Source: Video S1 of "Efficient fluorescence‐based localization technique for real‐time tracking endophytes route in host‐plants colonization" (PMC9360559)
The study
The authors make plant-associated Bacillus strains used as biological control agents competent, transform them with plasmids carrying a fluorescent reporter (eGFP or the red protein pporRFP), inoculate seeds of sorghum and Arabidopsis with them, and examine the seedlings by fluorescence microscopy and PCR.

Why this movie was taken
It is one of four videos, one per strain, of inoculated sorghum. It shows a root of a 7-day-old sweet sorghum seedling (Topper 76-6) grown from seed soaked with strain IMC8 (Bacillus thuringiensis) carrying pBSU101/eGFP. Green is the eGFP/FITC channel; there is no second marker, and no untreated root in this video. The seedling was mounted under a cover slip on a Keyence BX710 epifluorescence microscope (not confocal; methods state a 4x objective). The computer monitor was filmed with an iPhone, so phone, stage or focus changes may also appear as motion. The picture is a single panel inside a page with printed text. No clock or scale bar is visible in the frames supplied; frame interval and scale are not stated.

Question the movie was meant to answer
Where is green signal seen in the inoculated root, and does its position or appearance change during the recording?

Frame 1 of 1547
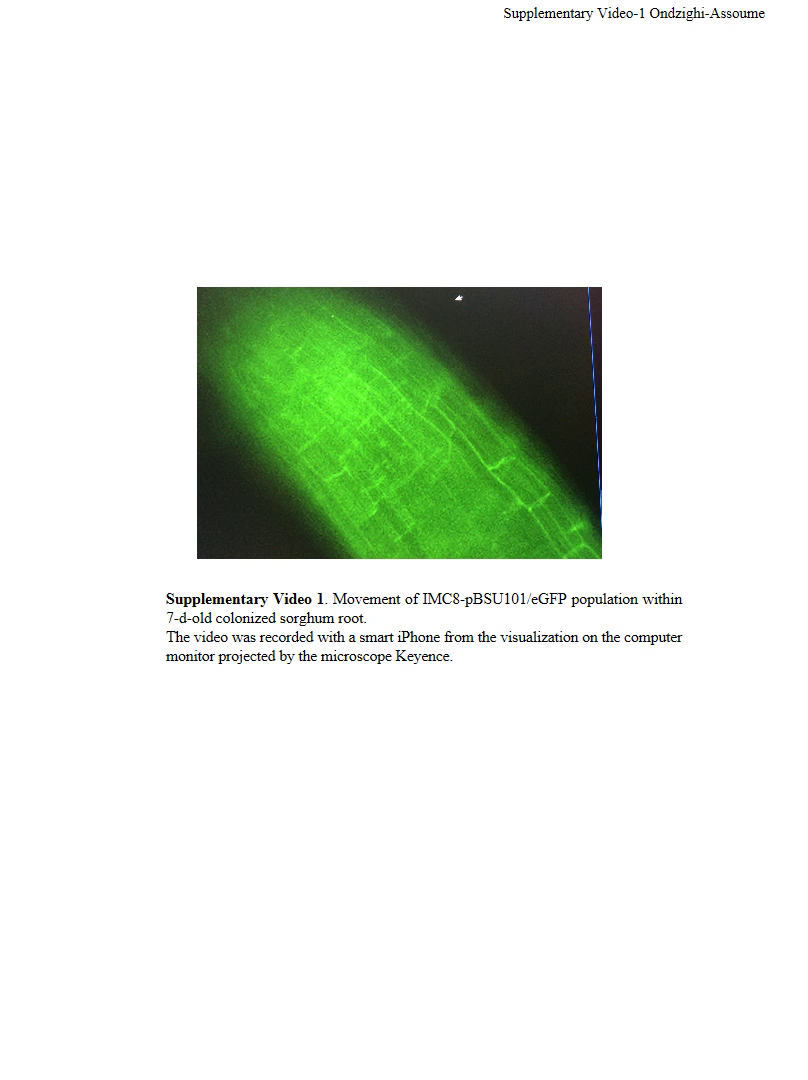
A sorghum root grows as files of cells that elongate and stack end to end, bounded by walls whose shared spaces form the apoplast. In other plants, endophytic Bacillus feed on root exudates, settle on the surface and along epidermal cell junctions, and enter through cracks or between cells. Here the seed was soaked in B. thuringiensis IMC8 carrying an eGFP plasmid, so bacteria that kept the plasmid through seven days of seedling growth could mark where they live; the movie asks where that signal sits and whether it moves.

At the start, the root holds a diffuse signal throughout its tissue, strongest toward its blunt, probably apical, end. Sharper signal follows the long side walls and cross-walls of the cell files, and short, irregular segments and specks lie among the cells in the middle of the root. The wall pattern would fit bacteria lining the apoplast, but plant walls can also autofluoresce in this channel through lignin, bound flavonoids and other phenolics; ferulate alone is a weaker candidate, being mainly blue under UV at neutral pH [PMC7288016]. Without an untreated root the two cannot be separated. The haze mixes light from many depths in widefield. The irregular segments are the better candidates for bacterial clusters, but no individual rod is resolved, and one frame cannot show movement.

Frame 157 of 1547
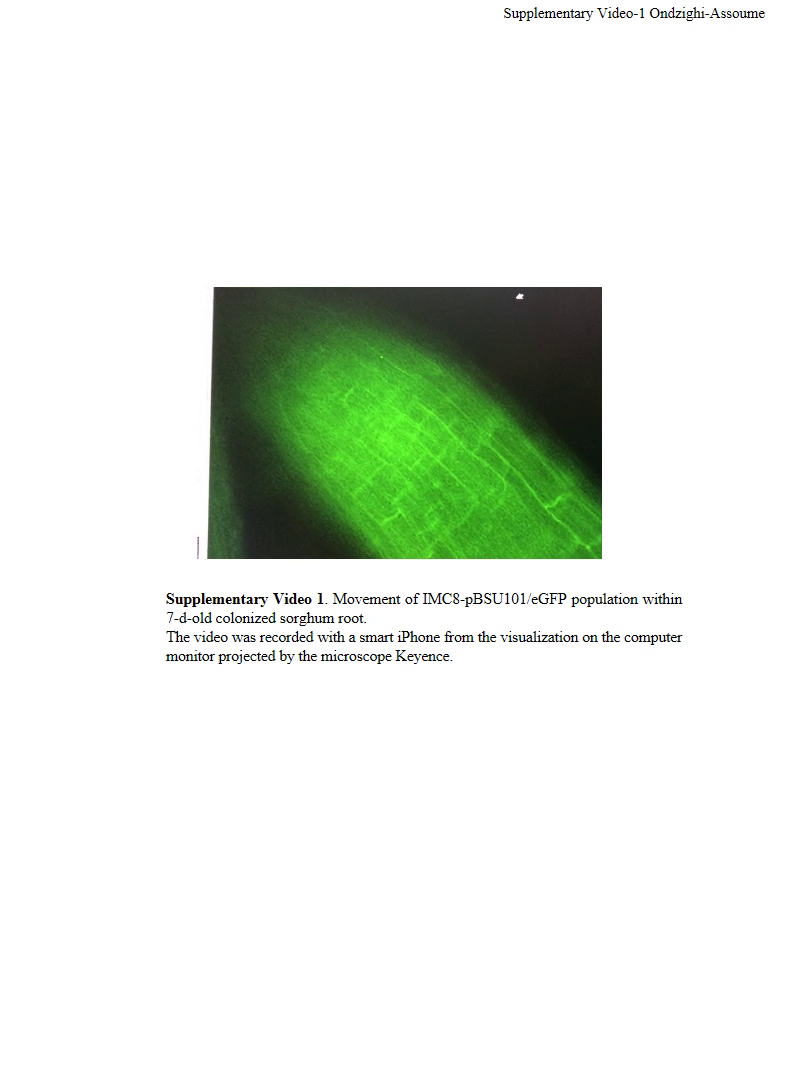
The root's fluorescent pattern stays fixed to its cell files, so this interval gives no evidence of bacteria travelling through the tissue. The hooked segments, the bright stepped cross-wall near the flank and the small spot by the upper side wall keep their places relative to one another; they all shift together as the phone's view of the monitor moves. Swimming bacilli should change position against the walls, even over the few seconds this probably spans at ordinary phone frame rates.

Signal held in place fits wall phenolics, and equally bacteria settled in the apoplast, perhaps in a matrix. The irregular segments are therefore weaker evidence for a mobile population, though single rods swimming below this resolution would be missed.

The shifted view takes in more of the root's rounded end, where signal fades gradually, supporting an apical region. A faint second fluorescent area appears beside the root, possibly other tissue, but its identity is unclear.

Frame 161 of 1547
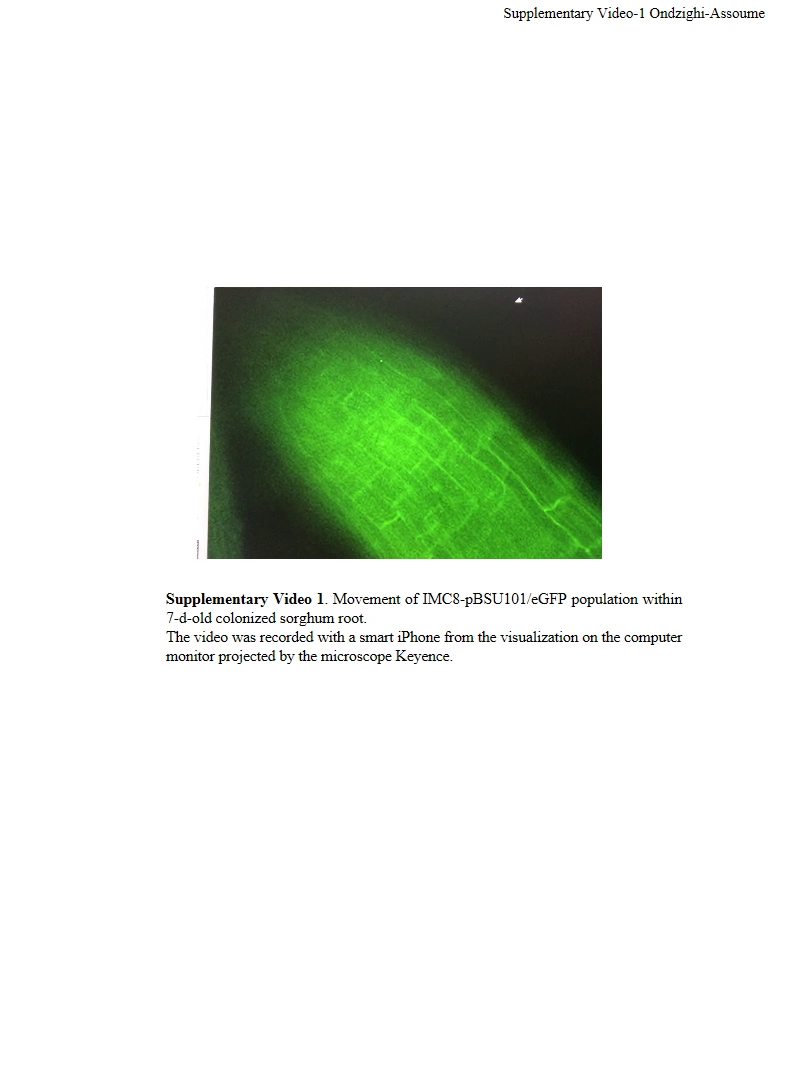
The root and its fluorescent pattern did not visibly change. The hooked segments, the bright stepped cross-wall and the spot near the flank keep their places against the cell files, and the monitor's cursor shifts by a similar small amount, so the phone moved rather than the tissue or any bacteria. Walls and segments are no sharper and the tissue no brighter than just before, so nothing here suggests bacteria gathering at one site or raising their eGFP output.

These few frames probably span only a fraction of a second. Swimming *Bacillus subtilis* in other work averages about 15 to 25 micrometres per second [PMC9069135], so even a motile rod would travel only a few micrometres here, too little to detect at this magnification. This interval therefore neither supports nor excludes motility; it shows only that the larger fluorescent structures are stationary, as either wall phenolics or settled bacteria would be.

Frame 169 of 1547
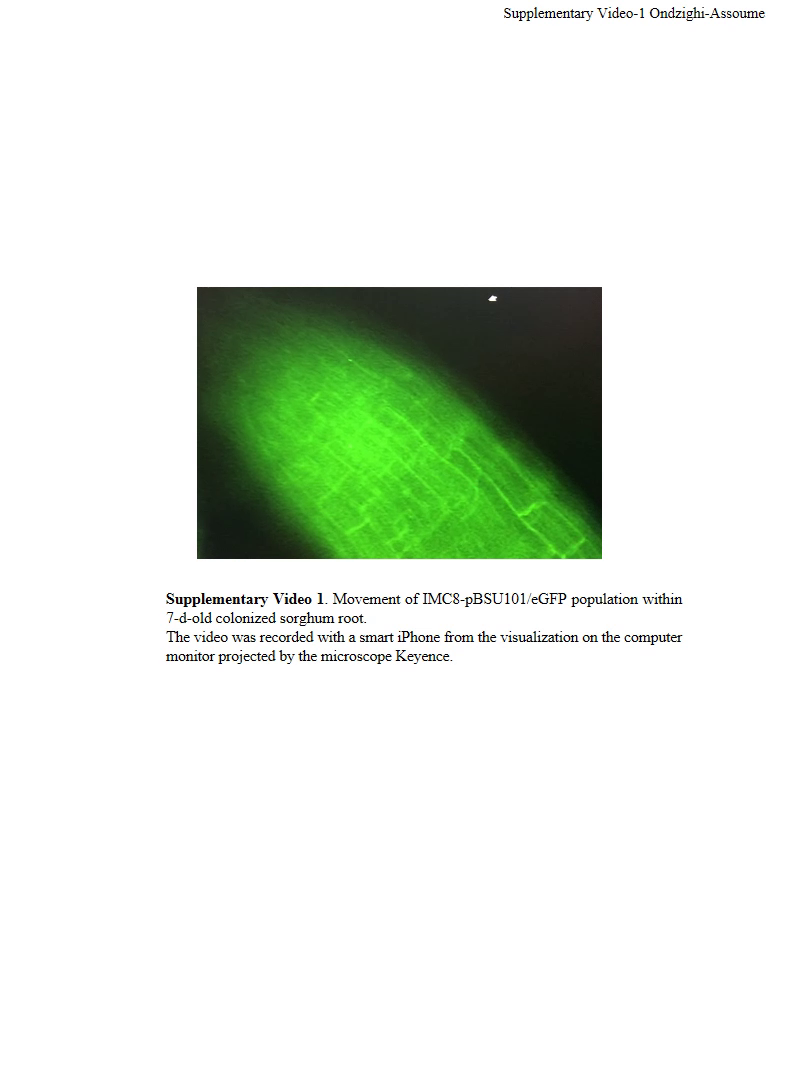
The whole root looks brighter, interior haze and older mid-root files alike, but neither the bacteria nor the plant need have changed. The glow rises by roughly 5 to 10 percent over only a few frames, as the monitor's white border leaves the phone's view, so automatic exposure probably explains it. New eGFP must be translated and its chromophore must mature, which takes minutes, and bacterial division is slower still. The tissue haze and the walls brighten together, whereas bacteria gathering at one site would brighten that site alone.

The hooked segments, the stepped cross-wall and the spot near the flank keep their places in the cell files, so again no bacterial travel is visible. The interior behind the rounded end remains the brightest region, which probably reflects how much fluorescent tissue lies in the light path, including small, cytoplasm-rich cells if this is the apex; bacteria could contribute, but brightness here cannot measure how many.

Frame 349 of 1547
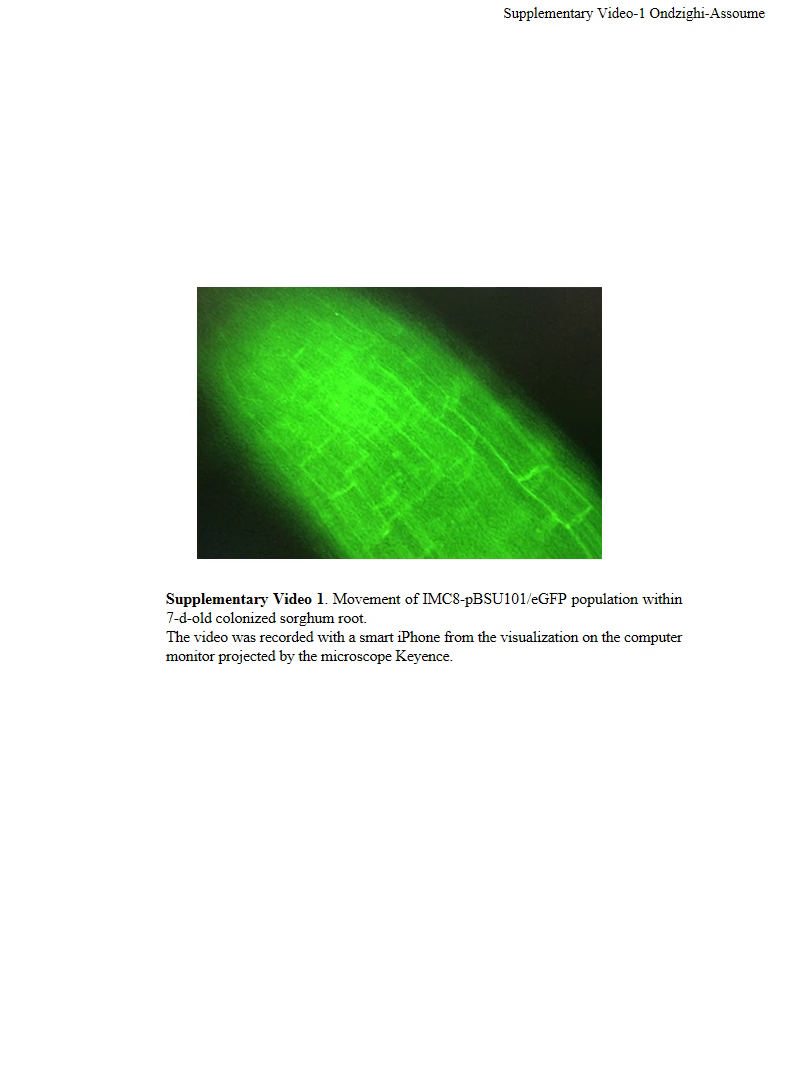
The root's larger fluorescent structures stay in register with its cells, and this longer interval is a better test of bacterial travel. At a usual phone rate it lasts about six seconds, long enough for a swimming *Bacillus* to cover roughly a cell length. Yet the stepped cross-wall, the hooked segments and the flank spot keep their spacing apart from a slight overall enlargement, and the late slide of the whole root is probably a phone movement. If bacteria make this signal, most are held in place; unresolved single swimmers remain possible. The fine rippling grain over the tissue is probably monitor interference, not swarming cells.

The slide shows more of the older tissue, where a long cell near the flank has a bright point at its corner and small specks lie among mid-root cells. Cell corners border intercellular spaces where endophytes could lodge, but they are also rich in wall phenolics. The compact specks are more plausible bacterial clusters than the continuous walls, though nuclei or other autofluorescent bodies could look alike.

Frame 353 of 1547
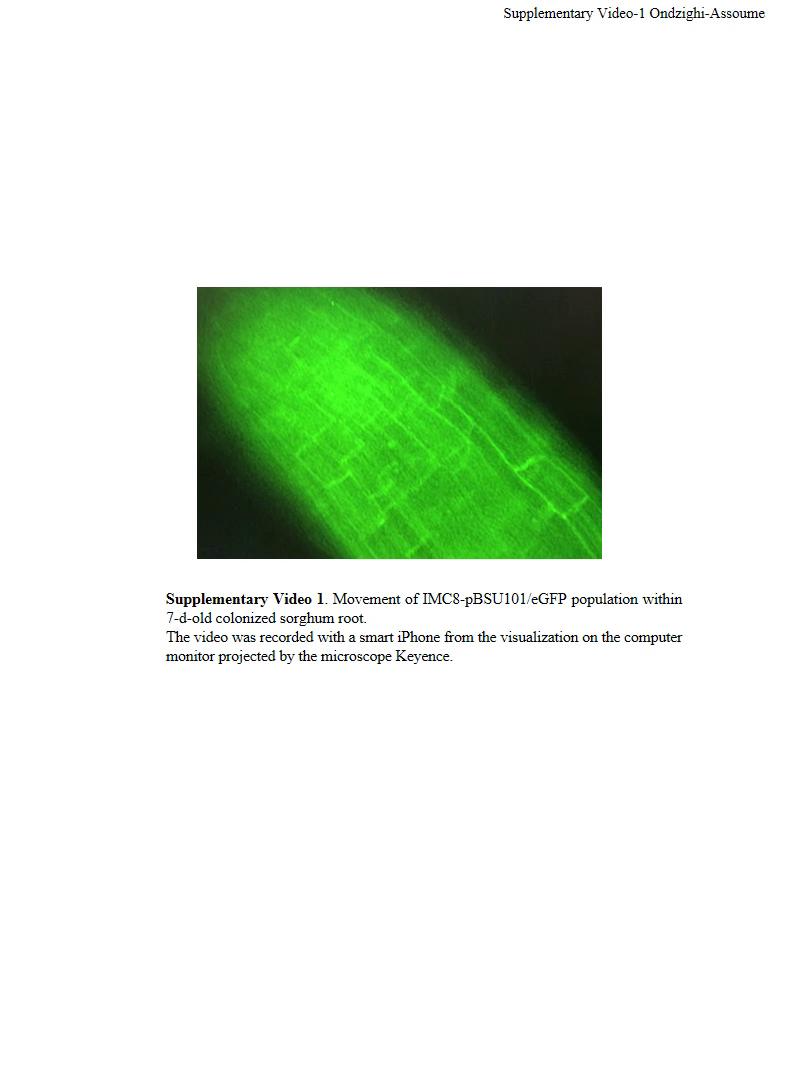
The root and its fluorescent structures did not visibly change. The flank spot, the stepped cross-wall, the bright corner of the long cell and the mid-root specks all slide together by a small, similar amount, continuing the earlier drift. Bacteria moving through the apoplast would shift against the walls, and none of the resolved signal does. These four frames probably span little more than a tenth of a second, so a swimming rod would advance only a few micrometres; this stretch cannot test motility.

The side walls, cross-walls and specks soften slightly together as the slide quickens, which fits motion blur rather than loss of eGFP or bacterial dispersal. In the older tissue, the thin cross-walls join the side walls into closed outlines of single cells. That continuity fits wall phenolics more simply than bacteria, which often colonise patchily in other roots, although a bacterial lining of the apoplast remains possible.

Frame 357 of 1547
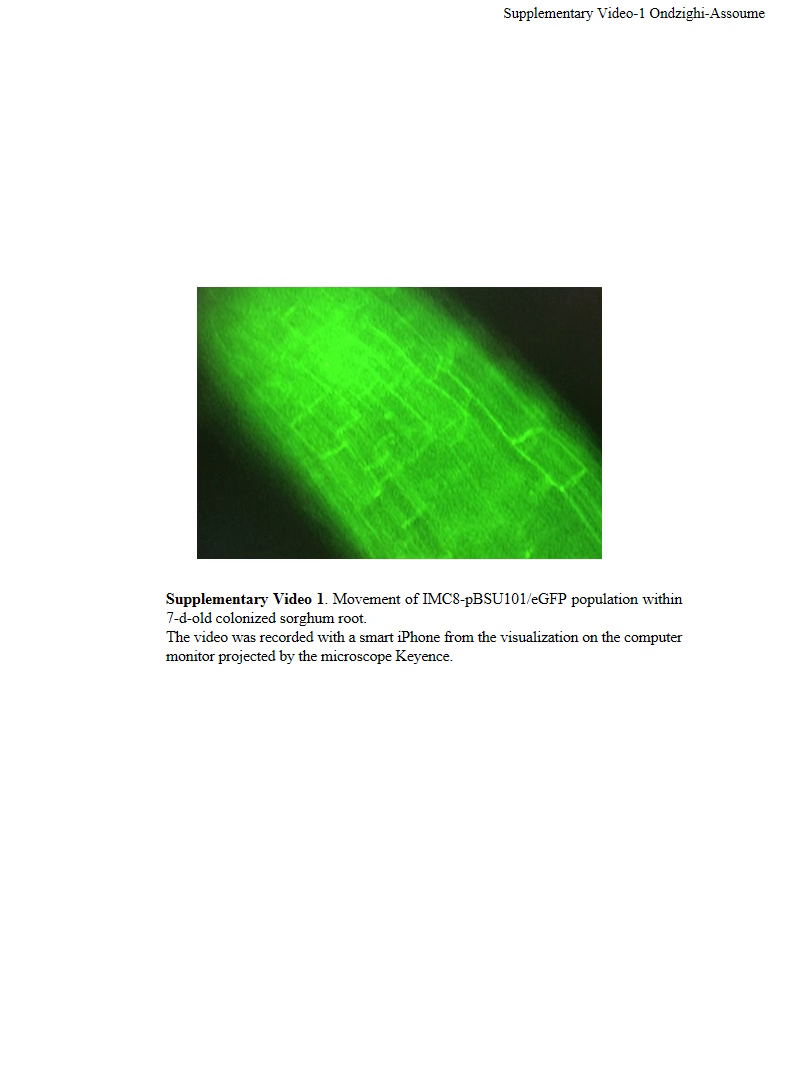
The root's fluorescent structures still travel as one set with the cell files, so nothing here shows bacteria moving through the tissue. The stepped cross-wall, the bright corner of the long flank cell, the round mid-root spot and the curved segment beside it all slide by nearly the same amount, and the flank spot near the tip disappears only because the slide carries it out of view. As before, so few frames are too brief to test swimming.

The slide exposes slightly more older tissue, where further small bright specks lie between the long side walls. The round spot and curved segment appear to sit within a cell's outline rather than along its walls, which makes wall phenolics a less natural explanation for them. They could be bacterial clusters, a nucleus with nearby cytoplasm, or part of a wall at another depth; widefield imaging cannot say whether they lie inside the cell or above or below it.

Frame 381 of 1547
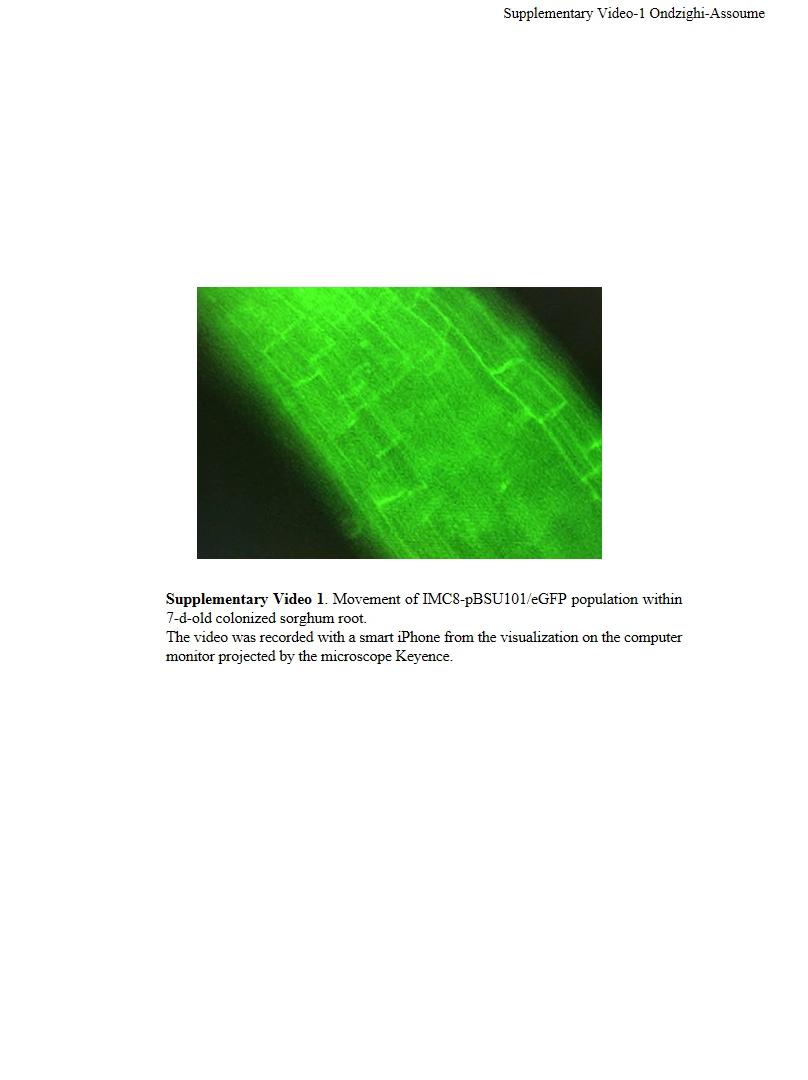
The root's signal keeps its place on the cell files while the view slides well into older tissue, so again nothing shows bacteria travelling. The stepped cross-wall, the long cell's bright corner, the round mid-root spot and the curved segments beside it all move together with nearly unchanged spacing. At ordinary phone rates this lasts just under a second, so a swimming rod might advance a fraction of a cell length, and unresolved swimmers remain possible.

Newly exposed older files carry bright cross-walls on both flanks, one a strong bar joining a side wall at the opposite flank. Repetition at cell ends fits ordinary wall phenolics, though bacteria lodged at junctions could add signal. A compact speck between the files is a less wall-like candidate for a cluster.

A faint rounded outline protrudes from the epidermis near that bar. It could be a young root hair, a loosened cell or surface material; its dim edge does not identify bacteria.

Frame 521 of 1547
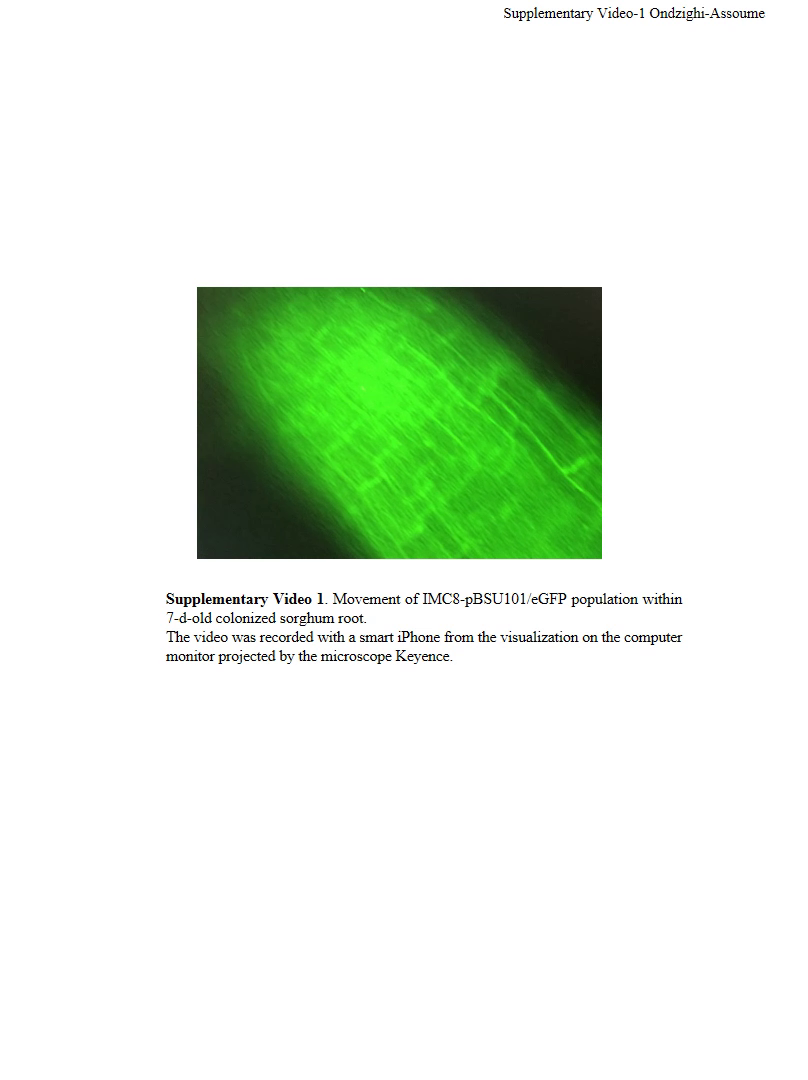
The root's fluorescent structures keep their positions as the view slides into older tissue and then swings back toward the tip, so the signal appears fixed to the plant's architecture rather than carried by travelling bacteria. The bright bar, the compact speck between the files and the long flank cell move together throughout; over the roughly five seconds this probably lasts, directed swimming could have carried a rod a cell length or so. The final lengthwise streaks are motion blur from the fast return, not a stream of bacteria.

The interior glow leaves and returns with the region behind the rounded end. Exposure may alter its strength, as noted before, but its location belongs to that tissue, probably because more fluorescent material lies in the light path there. Bacteria could add to it.

Older tissue shows closely spaced cross-walls outlining short flank cells, again a wall-like pattern. The rounded protrusion stays attached to the epidermis without visible growth, so its identity remains open.

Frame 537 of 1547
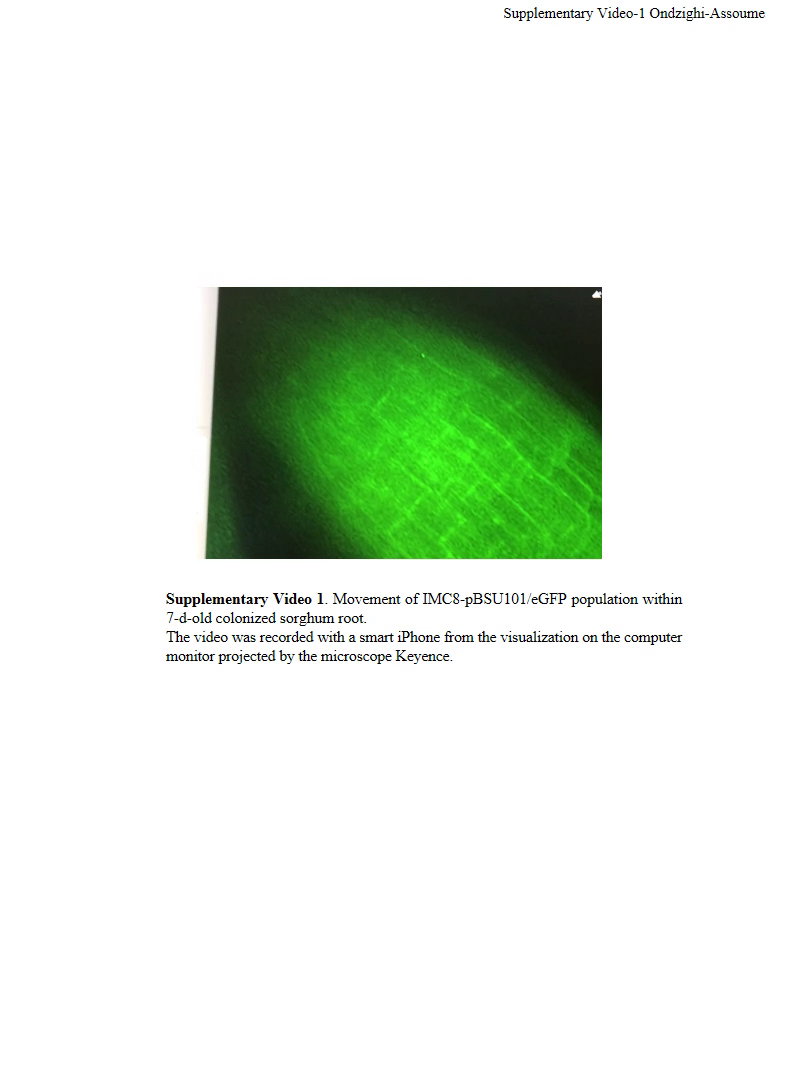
The bright spot on the root's flank near the tip is held in place on the tissue: it returns at the end of the same thin side wall, after being out of view since about frame 357. That absence probably lasted some five to six seconds, long enough for a free-swimming rod to leave, so the spot fits an attached bacterial cluster, a fluorescent wall body or adhering material. Its return does not say which. The streaks also resolve into side walls joined by short cross-walls, confirming that they were plant walls blurred by the fast return.

The interior glow weakens within roughly half a second, together with the haze and walls. Mature eGFP is normally far more stable than that, and bacteria could not disperse so uniformly. Exposure probably explains much of it as the white border comes back, reversing the earlier rise, but dimming begins slightly before the border shows, so the phone's angle to the monitor may contribute.

